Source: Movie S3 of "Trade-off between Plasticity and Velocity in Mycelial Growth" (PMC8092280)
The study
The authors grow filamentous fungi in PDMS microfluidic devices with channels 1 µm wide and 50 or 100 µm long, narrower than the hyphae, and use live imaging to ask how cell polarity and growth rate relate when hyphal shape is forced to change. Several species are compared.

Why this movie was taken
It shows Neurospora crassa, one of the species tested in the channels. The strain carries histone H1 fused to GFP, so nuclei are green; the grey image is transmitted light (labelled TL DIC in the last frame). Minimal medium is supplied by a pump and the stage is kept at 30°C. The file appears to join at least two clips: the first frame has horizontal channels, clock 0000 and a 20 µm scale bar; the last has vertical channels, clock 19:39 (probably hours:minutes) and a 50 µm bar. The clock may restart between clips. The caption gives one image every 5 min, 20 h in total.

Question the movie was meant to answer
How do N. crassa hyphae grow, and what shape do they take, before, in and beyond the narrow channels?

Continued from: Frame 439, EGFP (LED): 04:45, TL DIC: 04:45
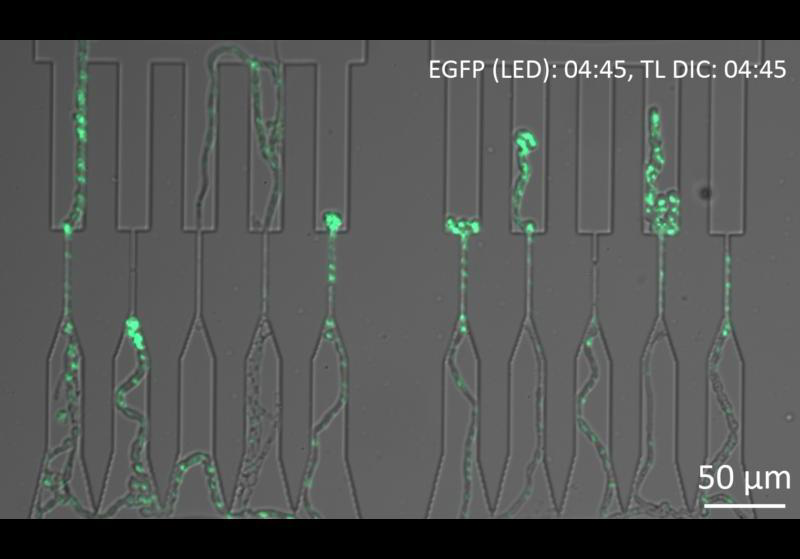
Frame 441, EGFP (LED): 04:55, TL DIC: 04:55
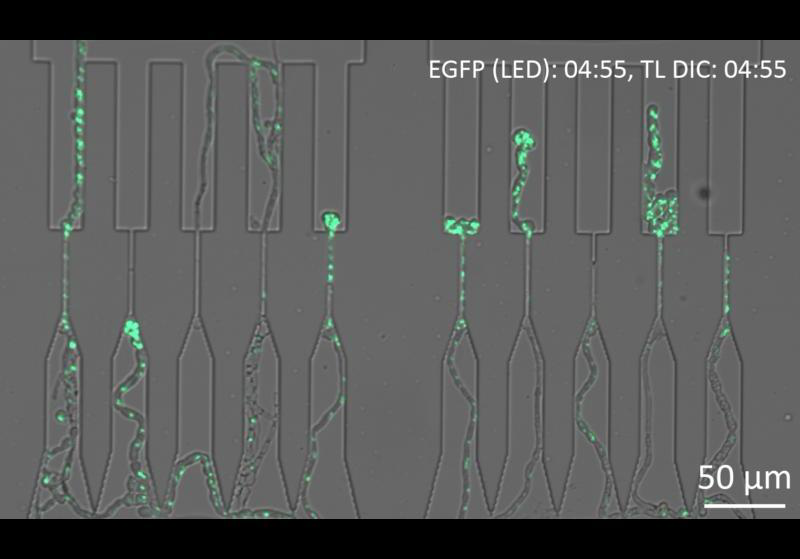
The hyphae barely grew in these ten minutes. In the second device, the tube that recovered from the fourth hypha's lobes advanced no more than about 1 µm, within measurement error, although its earlier average of 0.35 µm/min would have added about 3.5 µm. Its new apex has therefore probably slowed or paused, so re-establishing a single growth site did not guarantee steady extension; the interval is too short to call it a stall. The swollen ends did not visibly enlarge, and no blocked tip emerged.

Sharper focus resolves the histone H1-GFP signal in the lobes into many small, separate nuclei, so the crowding there does not mean that nuclei had fused or broken down. In the first device, a few nuclei are now distinct in the vacuolated fourth parent segment, and one lies just inside its constriction. My report of near-complete nuclear loss there was partly a focus effect, and one frame cannot show whether that nucleus is moving forward.

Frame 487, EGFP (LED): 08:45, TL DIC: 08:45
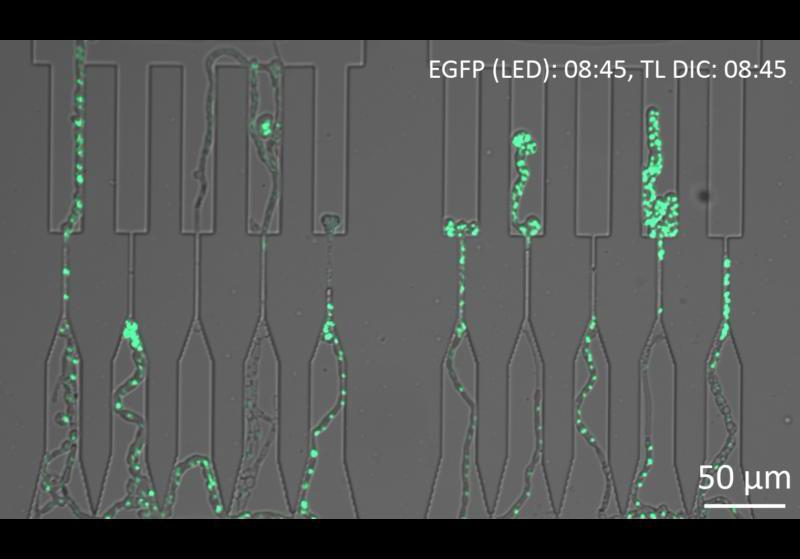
Growth has shifted from tips to sideways swelling, and one released end has failed. In the second device, the fourth hypha's recovered tube gained no visible length in almost four hours. Its base instead widened into nuclei-packed lobes, mostly by 07:35, so the directed growth it regained was transient. The second hypha likewise bulged beside its exit. Wall synthesis probably continues without one dominant vesicle-delivery site.

Histone H1-GFP nuclei spread back from the fourth hypha's lobes into its constriction, nearing the entrance by 08:05, while others refilled its parent segment from the inlet side. Nuclear traffic is therefore not strictly forward. The second and third parents also refilled, but the third's confined apex did not advance, and nuclei packed the fifth's constriction without emerging.

In the first device, the fifth's rounded end lost its nuclei between 06:15 and 08:05, leaving a shrunken remnant, while nuclei stayed bright around its channel mouth. Lysis contained by a septum, or withdrawal of contents, could explain this. A nuclei-filled swelling also formed on the looping tube.

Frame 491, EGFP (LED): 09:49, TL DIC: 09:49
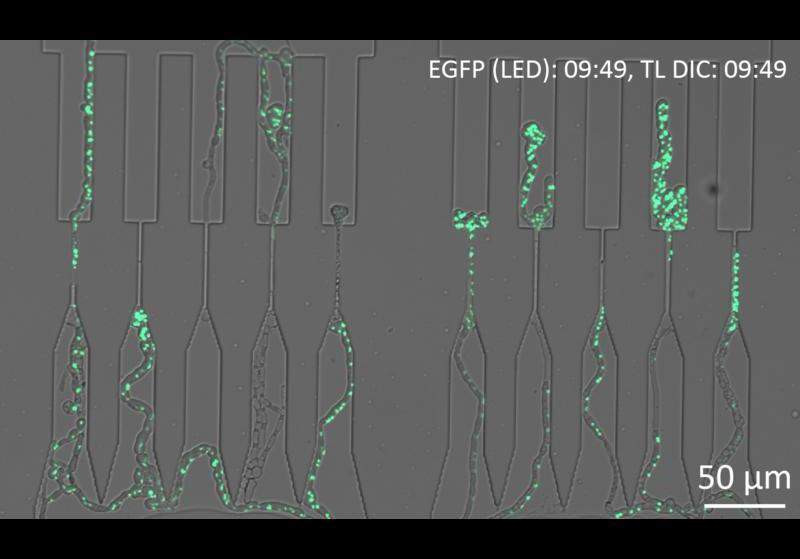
The second device's second hypha has regained directed growth, but through a new branch rather than its old tip. The bulge beside its exit, which I described as sideways swelling, sent out a tube that gained roughly 18 µm by 09:39, at least 0.3 µm/min, then showed no further gain by 09:49. Its old swollen tip did not enlarge. A fresh polarity site, presumably with its own vesicle supply, can therefore form in a swollen compartment, so bulging there was not simply failure. Histone H1-GFP nuclei moved into the branch while the bulge became sparser. The constriction behind shows no nuclei, so the branch probably drew on those already past the gap.

Elsewhere, the fourth hypha's tube and the third and fifth hyphae's confined fronts gained no clear ground. In the first device, nuclei cleared from the entrance half of the first constriction, consistent with forward transport. The fifth hypha's nuclei instead left its constriction's entrance, its remnant unchanged, which favours partial withdrawal toward the parent. Sharper focus separates nuclei that looked clumped at 08:45.

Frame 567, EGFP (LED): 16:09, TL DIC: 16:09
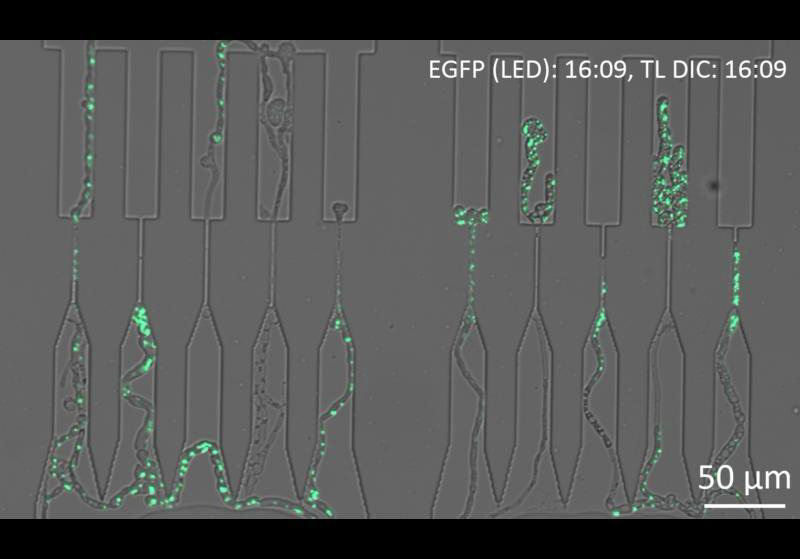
Growth in the second device is again coming from a swollen compartment rather than a squeezed tip. One of the fourth hypha's basal lobes extended alongside the older tube by roughly 25 µm, mostly between 11:59 and 13:59, then stopped. Histone H1-GFP nuclei left its constriction over the same hours, probably drawn forward, so the backward spread I noted earlier was temporary. A polarity site can thus reappear repeatedly in lobed wall, but each burst is brief. Dark gaps between the nuclei by 16:09 suggest vacuolation there and in the second hypha, whose branch hardly grew while its parent segment lost its nuclei, consistent with dwindling resources.

In the third, nuclei entered the constriction by 13:59 while vacuoles filled the parent, yet its front stayed put. The fifth's packed nuclei did not emerge.

In the first device, the loop's fourth-chamber part abruptly lost its nuclei after 14:59, but nuclei stayed bright in the third chamber. Lysis limited by a septum is likely.

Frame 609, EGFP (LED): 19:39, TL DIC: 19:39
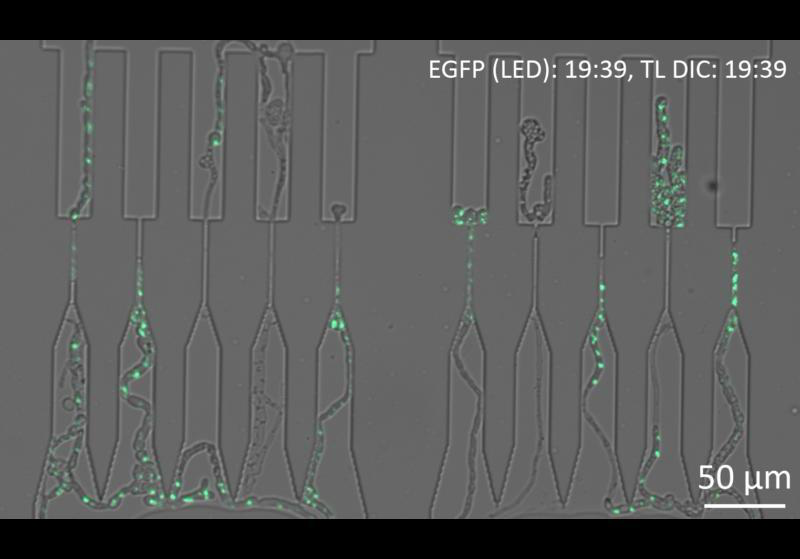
Even late in the culture, these hyphae can shift growth to new sites while older compartments fail. In the first device, the arched hypha below the third channel lost most histone H1-GFP nuclei between 16:39 and 17:19 and filled with vacuoles. A new nuclei-filled branch appeared at its base by 18:59 and was about 24 µm long by 19:29, growing at about 0.6 µm/min; at 19:39 its end had split into two tips. A fresh polarity site can therefore work as fast as most free tips in this movie, and then divide in two, probably drawing on connected hyphae.

The second hypha, long crowded at its mouth, entered its constriction from about 18:19. Nuclei were roughly 25 µm deep by 19:39, and the filled stretch of the gap lengthened with them, so its tip probably grew too. Blockage at a mouth, even for most of a day, need not be permanent.

In the second device, the second hypha's emerged tubes went on fading and lost their last nuclei by about 18:19, yet kept their outline. Gradual autophagy or death fits better than bursting. The third parent regained nuclei and lost vacuoles, so vacuolation was reversible, but its front did not move.

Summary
*Neurospora crassa* hyphae are multinucleate tubes. From other work, vesicles focused at the apex build new wall while turgor and cytoplasmic flow push contents forward. Here, narrow channels strained that system.

In the first recording, one hypha crossed 50 µm in about an hour, at roughly 1 µm/min, emerged around 01:20, and then slowed from 0.7 to 0.3 µm/min. Another had begun a knobbed stub by 03:20 and was lobed after a break announced as 10 hours, while hyphae stuck at the channels branched elsewhere.

In the second, two long tubes were already through at 00:05, but all four ends that emerged then or later swelled, the last two leaving at 10:29 and 10:49. Some emerged ends lost their histone H1-GFP nuclei by 16:09–19:39.

In the third, swollen compartments sometimes restarted directed growth, first from about 02:15 and later by branching, but each burst was brief.

Nuclei passed the gap in single file, usually close behind the tip, and sometimes retreated. Vacuolation spread and occasionally reversed, so limited resources or poor health probably added to the effect of squeezing.

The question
The movie answers this partly. Before the channels, hyphae are regular tubes several micrometres wide, and many stop at or just inside the mouths (0000, 08:51). Inside, they become thin threads with nuclei in file. Advance ranges from about 1 µm/min to bouts near 0.4 µm/min with pauses of hours, or a lasting stall. Beyond, they widen at once: some form tubes, at first thinner than the parent (first clip, 03:20) or of about normal width (second clip, 09:49), but many become rounded or lobed and nearly stop (third clip, 04:45 and 19:39). Confinement therefore often, but not always, precedes loss of polarity. Growth before entry is poorly sampled, the long tubes mostly formed before recording, and no unconfined control separates squeezing from declining health. Companion movies help: *Aspergillus nidulans* leaves such channels as thin tubes (S1), and *N. crassa* in high osmotic medium emerges as tubes with chitin synthase at the tip (S8), which fits turgor contributing to the swelling.

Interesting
1. Swollen compartments formed new directed tips (third clip, about 02:15–04:45, by 09:39 and 11:59–13:59), the first at up to 0.8 µm/min. The polarity machinery may survive but compete among several sites. The regrowth is clear; the mechanism is a guess. In companion movie S5, GFP-CHS-1 stays at a stalled confined tip but spreads through a released, swelling dome. Filming it through a recovery would show whether one focus re-forms before each tube.

2. Nuclei and tips usually advanced together inside the gap (second clip, fourth and fifth hyphae), but sometimes nuclei entered while the front stood still (third clip, third hypha), and some returned toward the parent. Nuclear transport may be partly uncoupled from growth. I am fairly confident of the movement. Labelling wall and cytoplasm, tracking flow with inert particles, and disrupting microtubules or dynein would separate flow from motors.

3. Released ends lost their nuclei within about ten minutes while connected hyphae stayed nucleated (second clip, 16:09–16:19; third clip, 15:09–15:19). Septal plugging by Woronin bodies (PMC2690989) may contain lysis, though withdrawal could explain slower cases. I am moderately sure. Calcofluor white would show septa, propidium iodide death, and *hex-1* mutants lacking Woronin bodies should lose more of the hypha.

